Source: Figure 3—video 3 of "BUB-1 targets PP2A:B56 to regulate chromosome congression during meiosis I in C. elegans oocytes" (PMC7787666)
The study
The authors film fertilised oocytes dissected from C. elegans worms during female meiosis I, and test what PP2A does there and what controls where it is found. PAA-1 is the worm's only PP2A scaffold subunit; BUB-1 is a kinase.

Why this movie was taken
It compares a wild-type oocyte with one depleted of BUB-1 by RNAi. There are two rows, one oocyte each. From the caption order the top should be wild type and the bottom bub-1(RNAi), but both rows are printed "wild type", so the bottom genotype is unsure. Left: GFP::PAA-1 (grey, despeckled). Middle: mCherry::histone, marking chromosomes (grey). Right: merge, PAA-1 green, histone magenta. Spinning-disk confocal, maximum-intensity projections. The clocks are in seconds relative to metaphase I (0 is the frame before chromosome separation is seen); the first frame reads -40 in the top row and -60 in the bottom, and both end at 400. Scale bar 10 µm.

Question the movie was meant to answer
Where is GFP::PAA-1 in each oocyte over time, and does this differ between the two rows?

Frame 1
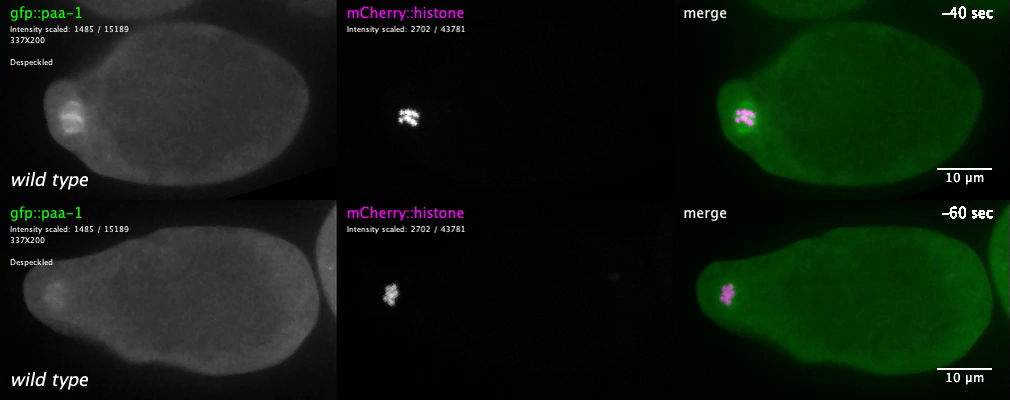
Each fertilised oocyte is completing meiosis I. Six bivalents (paired homologues held together by a crossover) must align on a spindle that lacks centrosomes and sits near the cortex at one end, before one set of homologues is discarded in a polar body. In *C. elegans*, cup-shaped kinetochores enclose each bivalent half, and a ring of proteins encircles the middle. BUB-1 is known at both sites, kinetochore and midbivalent ring [PMC5222697], and PP2A opposes kinases acting there. PP2A combines PAA-1, a catalytic subunit and a regulatory B subunit that usually chooses where it goes; BUB-1 could dock the B56 type. Because PAA-1 is the only scaffold, GFP::PAA-1 reports all PP2A pools, though not their activity. The experiment asks which of them need BUB-1.

The top oocyte is at or near metaphase: its bivalents are aligned, with their halves forming two parallel rows. PAA-1 is already brightest in a band between the two rows, over twice the nearby cytoplasm, with less on the outer halves and in two caps about 5 µm apart, where the spindle poles should be; the spindle lies roughly parallel to the nearby cortex. In the bottom oocyte, chromosomes form an irregular cluster inside a spindle-sized PAA-1 haze only about 1.4 times the cytoplasm, without a band or distinct caps, although cytoplasmic PAA-1 remains plentiful. That suggests failed recruitment rather than lost protein, and fits BUB-1 depletion, but the printed label leaves the genotype unconfirmed, and this oocyte is 20 s earlier.

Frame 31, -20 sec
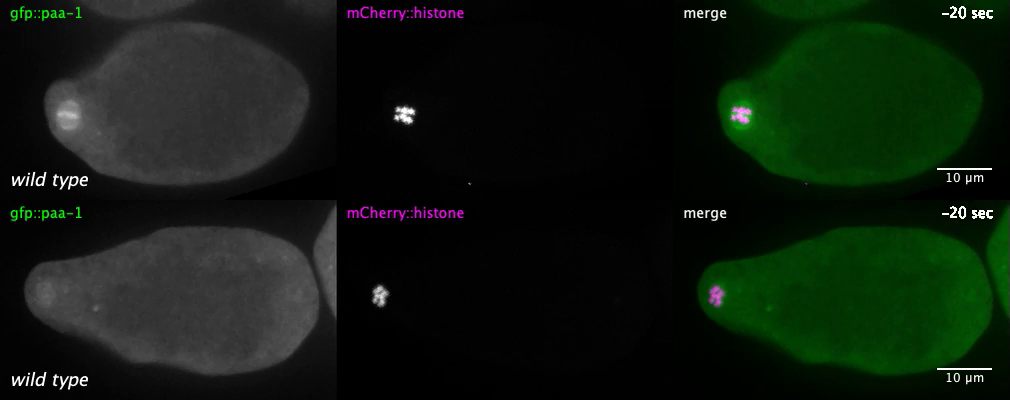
PP2A on the top spindle is sharpening onto the zone between the homologues while the spindle itself shortens. PAA-1's band between the two histone rows becomes slightly narrower and brighter, and the caps keep their brightness but draw in from about 5 to 4.4 µm apart. In other work the spindle shortens before it rotates [PMC10775986], so this oocyte is probably already leaving metaphase. The rows have become more regular but have not yet separated, so both changes precede visible segregation. PP2A is probably accumulating at the bivalent midregion, where it could oppose kinases such as Aurora B. Its source, kinetochores or cytoplasm, cannot be told from the projection.

In the bottom oocyte, the chromosome cluster has shifted closer to the cortex at the narrow end, so its spindle can still be carried there. Its bivalents remain irregularly arranged, and PAA-1 stays a dim haze with no line between homologues. With both clocks now at -20 s, the 20 s offset no longer explains the contrast. Reduced recruitment fits BUB-1 loss, although spindle orientation might blur a thin band.

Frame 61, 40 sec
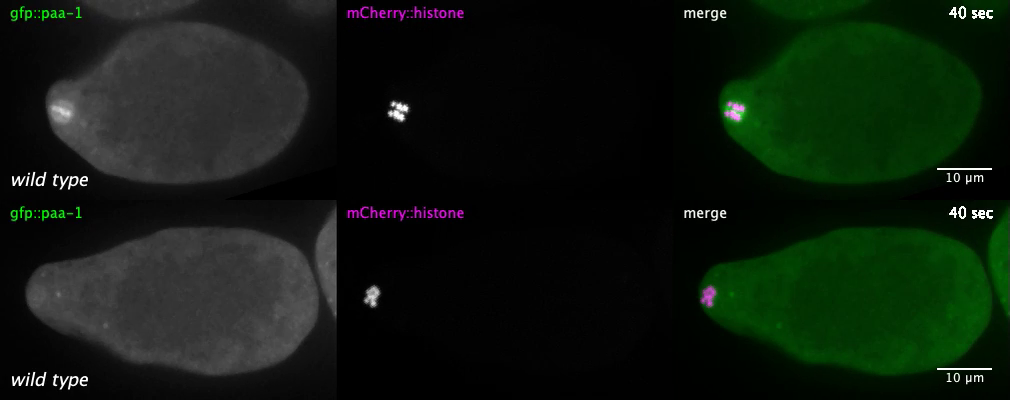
The top oocyte has entered anaphase I, and its PP2A stays between the separating homologues. PAA-1 sharpens into a strong line by 0 sec. The histone rows then begin to part, from about 1.5 to 1.6 µm between centres by 40 sec, and PAA-1 remains in that gap. The caps close in on the outer faces of the rows as the spindle keeps shortening to about 4 µm, and a weaker outer pool persists there, roughly half the line's excess over cytoplasm. In anaphase, separase is known to cut the cohesin joining homologues. PAA-1 staying behind suggests that it is held by midbivalent proteins left in the gap, or by microtubules assembling there, though this movie labels neither. The rows and PAA-1 line tilt together at 40 sec, probably the start of the rotation that turns one spindle pole toward the cortex.

In the bottom oocyte, the chromosomes move still closer to the cortex but remain an irregular cluster, without two clear sets. PAA-1 forms no line, and its spindle haze is fading, from about a third above the cytoplasm at -20 sec to a fifth at 40 sec. Since the top line persists through anaphase onset, a brief missed stage is less likely to explain this; poor recruitment fits better, although a tilted spindle could hide early separation.

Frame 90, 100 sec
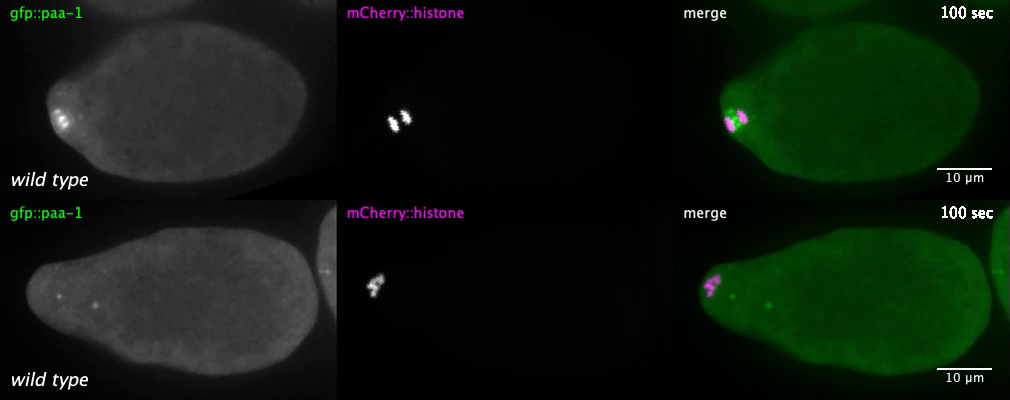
The top oocyte's spindle swings from lying roughly along the cortex to pointing one pole at it, while PP2A builds up between the parting homologues. The spindle axis has turned about 55° from its 0 sec orientation, and the histone rows compact into smooth bars about 2.6 µm apart by 100 sec. In *C. elegans*, dynein drives this rotation once Cdk1 activity falls, so one homologue set can be discarded. PAA-1 turns with the spindle; its gap signal rises to its highest level so far while the outer pool fades toward the cytoplasm, so PP2A becomes concentrated where the homologues have separated. From about 60 sec the line breaks into a few bright foci, probably midbivalent remnants or the start of central spindle assembly.

The bottom oocyte's cluster stretches obliquely from about 80 sec, perhaps as homologues are pulled or pushed apart, but does not resolve into two sets. Its PAA-1 haze sinks nearly to cytoplasmic level; a few puncta lie deeper in the cytoplasm, away from chromosomes. If this is *bub-1(RNAi)*, poor segregation could reflect BUB-1's other spindle roles, not just missing PP2A: depleted oocytes are known to show lagging and stretched chromosomes [PMC5684144].

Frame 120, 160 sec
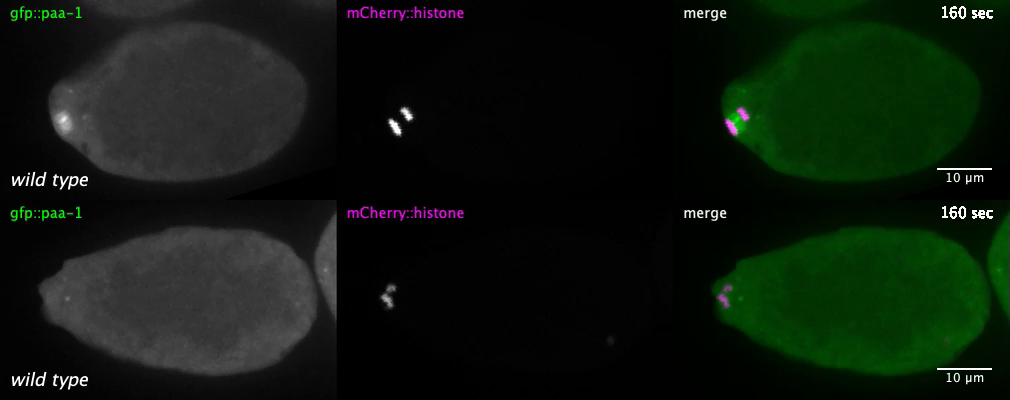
PP2A in the top oocyte is still held between the homologues as anaphase I continues, but its site there is changing. The histone bars move apart from about 2.6 to 3.2 µm between centres; rotation pauses until 140 sec, then the line joining the bars swings another 15° or so. PAA-1's separate foci blur into one broader patch, which stays near its peak to 140 sec and has dimmed by nearly a fifth at 160 sec, with little signal on the outer faces. This probably reflects remodelling of midbivalent remnants within the central spindle, whose microtubules are thought to push *C. elegans* homologues apart [PMC5684144].

In the bottom oocyte, the chromosome cluster begins to split by 140 sec, but into two uneven, ragged masses with no concentrated PAA-1 between them. By 160 sec the narrow end has abruptly drawn in around them by about 2 µm, leaving a blunt bulge with shoulders. Actomyosin contraction preparing polar body extrusion would explain this and suggests that the cell cycle is advancing despite poor segregation. The oocyte chromosomes dim at the same moment, which suggests that the oocyte also shifted in depth.

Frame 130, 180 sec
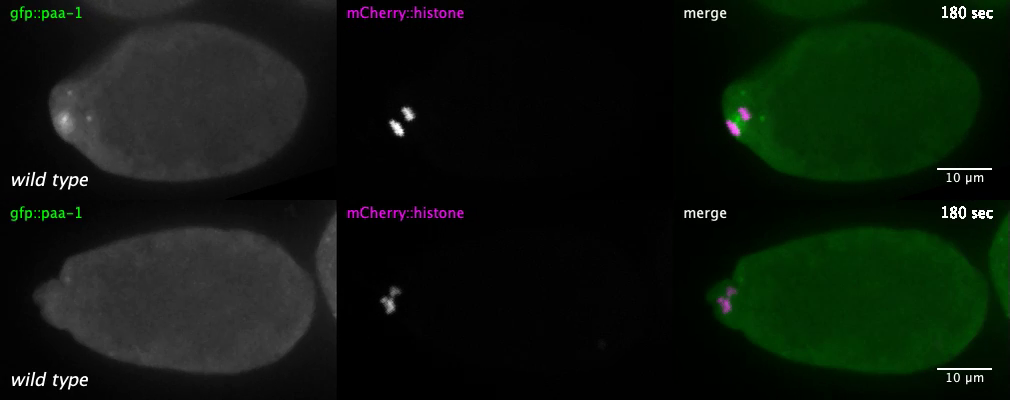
PP2A continues to leave the zone between the homologues in the top oocyte. The PAA-1 patch shrinks and dims, to roughly 60% of its peak excess over the cytoplasm, while cytoplasmic PAA-1 barely changes, so bleaching alone is an unlikely cause. The histone bars hold about 3.3 µm apart, gaining very little, so PP2A loss is not tied to a burst of separation. Midbivalent remnants that hold it are probably being dismantled as the central spindle matures, though drift out of focus could contribute. Small PAA-1 puncta near the spindle stand out more, especially one on its inner side; whether they come from the gap is unknown.

The bottom oocyte's bulge pushes out by roughly 1 µm and its neck sharpens, as expected if cortical contraction drives cytoplasm into a weakened cap over the spindle. Its chromosomes do not follow the tip; they remain near the bulge's base as joined, uneven lobes, still without concentrated PAA-1. Cortical remodelling is therefore advancing without clean homologue separation.

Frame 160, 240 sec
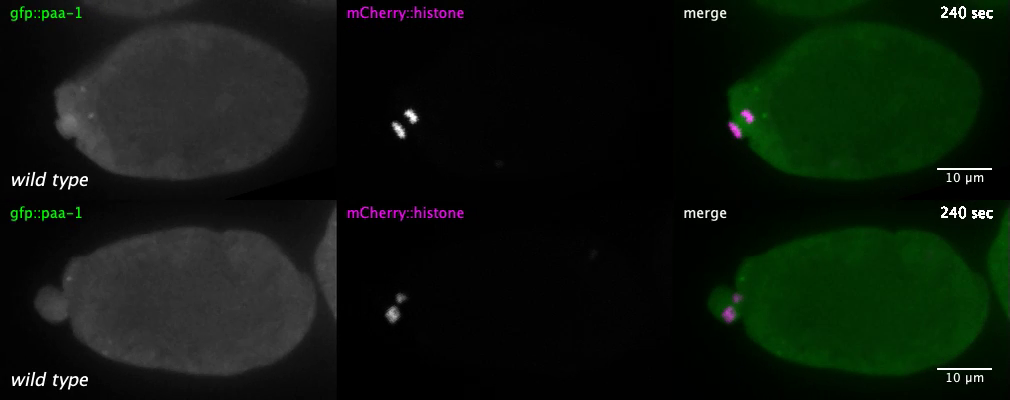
The top oocyte has begun polar body extrusion, and most of its midzone PP2A has already gone. PAA-1 in the gap fades through 220 sec, and about a quarter of its peak excess is left at 240 sec. By then the cortex has abruptly indented on both sides, leaving a small bulge around the outer homologues, with the indentations roughly level with the gap. This is probably an actomyosin ring. The homologues stay about 3.4 µm apart, so PP2A loss accompanies the shift from separation to cytokinesis, though the movie cannot show that it causes it. The bulge retains PAA-1 only as diffuse cytoplasm.

The bottom oocyte drew in its cortex by 160 sec, well before the top one, and its bulge is now rounded, about 6 µm wide, on a base still nearly as broad as itself. Its chromosomes resolve into one large and one small mass near that base, about 3.3 µm apart, with no PAA-1 line or patch between them, only a haze about a fifth brighter than the bulge's cytoplasm over the chromatin. Their axis lies oblique to the bulge's, so the furrow may not divide them cleanly. Shallow cortical folds elsewhere show broader contractility, which a few extra furrows also show in normal oocytes [PMC7571700].

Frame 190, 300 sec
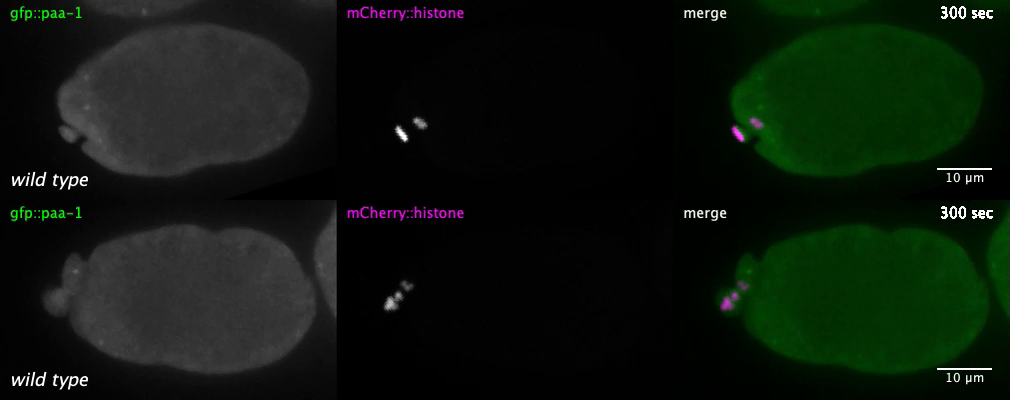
The top oocyte is pinching off its first polar body cleanly between the homologue sets, now that midzone PP2A is gone. The cortical furrows deepen, leaving a small bud of roughly 3 µm on a narrow connection, while the bars move from about 3.4 to 3.9 µm apart. PAA-1 does not return to the gap. The inner bar dims while the outer stays bright, probably through depth change or early decondensation. Whether the connection has sealed cannot be seen.

In the bottom oocyte, cytokinesis loses its focus. The bulge shrinks from about 6 to 5 µm on a narrowing base, while the shoulder beside it is constricted into a second lobe. Cytoplasm may be squeezed between them by misplaced contraction. The chromatin draws out into a chain: the large mass lies deeper in the first bulge, a small piece trails it, and the rest lies near the second lobe's base. This suggests that poorly separated homologues are being partitioned by the cortex. PAA-1 forms no band or patch between the pieces; a faint haze covers the large mass, and a separate punctum lies in the second lobe.

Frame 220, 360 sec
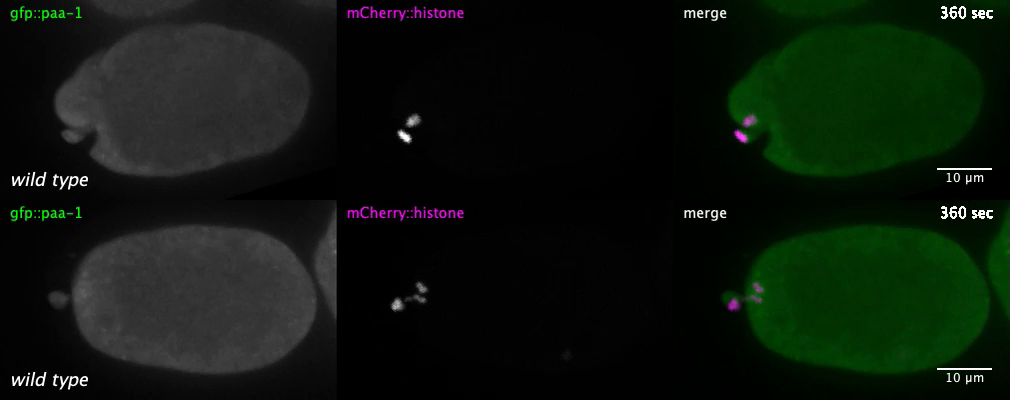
The bottom oocyte recovers from its unfocused contraction and narrows to one small polar body, but chromatin still spans the neck. The second lobe flattens by 320 sec as the first bulge swells back to about 6 µm, then merges into a smooth end by 340 sec. The bulge becomes a short cone, then by 360 sec a body about 3.5 µm wide on a very thin neck. Cytoplasm probably flowed back as cortical tension relaxed elsewhere and a ring closed, so the lost focus was temporary. The large chromatin mass is discarded in the polar body, while small pieces that had been inside the bulge at 320 sec end up back in the oocyte, because the neck forms beyond them. A faint histone strand joins the two, suggesting a lagging or still-linked chromosome. Only a diffuse PAA-1 haze, up to about a quarter brighter than the cytoplasm, surrounds the retained chromatin.

The top oocyte's bud stays attached with its homologue sets on opposite sides of the furrow, without a visible bridge. The sets draw closer, from about 4.1 µm at 320 sec to 3.2 µm, and their axis tilts as the surrounding narrow end is pinched into a broad lobe, so cortical deformation is probably moving them. The inner set looks rounder; midzone PAA-1 does not return.

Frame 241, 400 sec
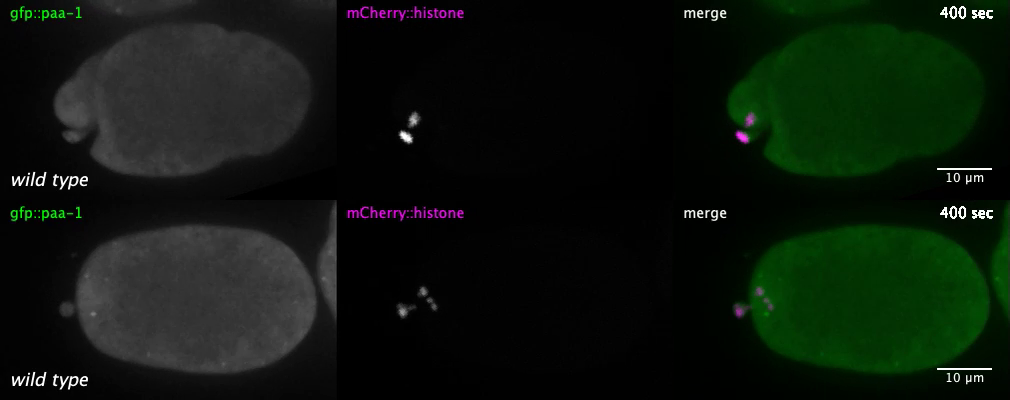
The bottom oocyte's two chromatin groups now appear to have come apart, after the polar body narrowed around its share. By 380 sec a gap separates the strand from the retained chromatin; what remains is a stub on the polar body, which at 400 sec still runs through the neck to the oocyte's edge. A lagging chromosome has probably pulled free or been severed, though a bridge too thin to see could remain. The retained chromatin forms an oblique row of about three pieces and moves slightly inward, while the polar body shrinks to roughly 3 µm. A diffuse PAA-1 haze, somewhat brighter than the cytoplasm, still covers the retained pieces, perhaps as a second meiotic spindle starts to form or because the projection is thicker there. Several PAA-1 puncta appear nearby, the brightest beside the chromatin rather than on it.

The top oocyte changes little: its homologue sets stay on opposite sides of the furrow and midzone PAA-1 does not return, with a similar faint haze around the inner set, while cortical folds elsewhere deepen slightly. Across the movie, PP2A concentrates between homologues only in the top oocyte. This fits BUB-1-dependent recruitment, if the bottom oocyte is *bub-1(RNAi)*.

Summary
PP2A acts in meiosis wherever its subunits dock, and GFP::PAA-1 tracks those sites, not activity. In the top oocyte, PAA-1 lies on aligned bivalents and presumed spindle poles at -40 sec, and is already brightest between the homologues. The caps draw in as the spindle shortens and the band sharpens to a line by 0 sec. It stays there as the homologues part (40 sec) and brightens as the spindle turns one pole toward the cortex (by 100 sec). It blurs into a patch that is dimming by 160 sec, and about a quarter is left at 240 sec, when the cortex furrows. The homologue sets lie on opposite sides of that furrow through 400 sec. Midbivalent proteins or central spindle microtubules probably hold this pool; BUB-1 itself is known to move from kinetochores to this gap [PMC5684144].

In the bottom oocyte, PAA-1 is only a faint spindle-sized haze around an irregular chromosome cluster, fading through 100 sec. The chromatin splits raggedly from 140 sec, the cortex constricts by 160 sec and forms a second lobe at 300 sec. One small polar body remains by 360 sec, its chromatin bridge apparently parted by 380 sec.

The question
In the top oocyte, PAA-1 goes from chromosomes, pole caps and a band between homologues (-40 sec) to the gap alone (brightest from about 100 to 140 sec), then fades from 160 sec and is gone by about 260 sec. In the bottom oocyte, it stays cytoplasmic, with a haze near chromosomes (about 1.4 times the cytoplasm at first, weaker later) and scattered puncta, and no line or patch between chromatin masses at any time. Frames at -40/-60, 40 and 100 sec show the contrast best. The localisation difference is clear, but whether BUB-1 depletion causes it is only partly answered: both rows are labelled wild type, each is one oocyte, and disorganised chromosomes could themselves remove or blur the docking site. The study's other movies support the caption order: wild-type oocytes repeat the top row's PAA-1 sequence, and labelled *bub-1(RNAi)* oocytes, filmed with the B56 subunits PPTR-1 and PPTR-2, repeat the clustered, ragged chromosomes.

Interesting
1. Midzone PP2A fades just before the top cortex furrows. Its departure might permit midzone maturation or cytokinesis, or simply reflect dismantling of its anchor. The order is fairly sure, causation unknown. Tethering PP2A to a midzone protein, with membrane and microtubule markers, would test it.

2. The bottom cortex draws in by 160 sec, about 80 sec before the top one, and later forms a temporary second lobe. Two labelled *bub-1(RNAi)* oocytes of the study also bulge at about 150 to 160 sec, against about 220 to 240 sec in two wild types. Chromosome or spindle disorder may weaken control of cortical contraction, or the microtubule stabiliser CLS-2, which works with BUB-1 and restrains furrowing [PMC7571700], may be misplaced. The lobe is clear; the earlier timing is less sure, because ragged separation makes time zero hard to set. Imaging myosin, anillin and tubulin in many oocytes, timed by an independent cell-cycle event, would help.

3. A chromatin strand crosses the bottom neck at 360 sec and has apparently parted by 380 sec. It could be a lagging chromosome pulled free or unresolved cohesion or DNA linkage. Lagging and stretched chromosomes are known after BUB-1 depletion [PMC5684144]. I am moderately sure of the strand and unsure of its cause. Cohesin and kinetochore markers with thin optical sections would distinguish these.

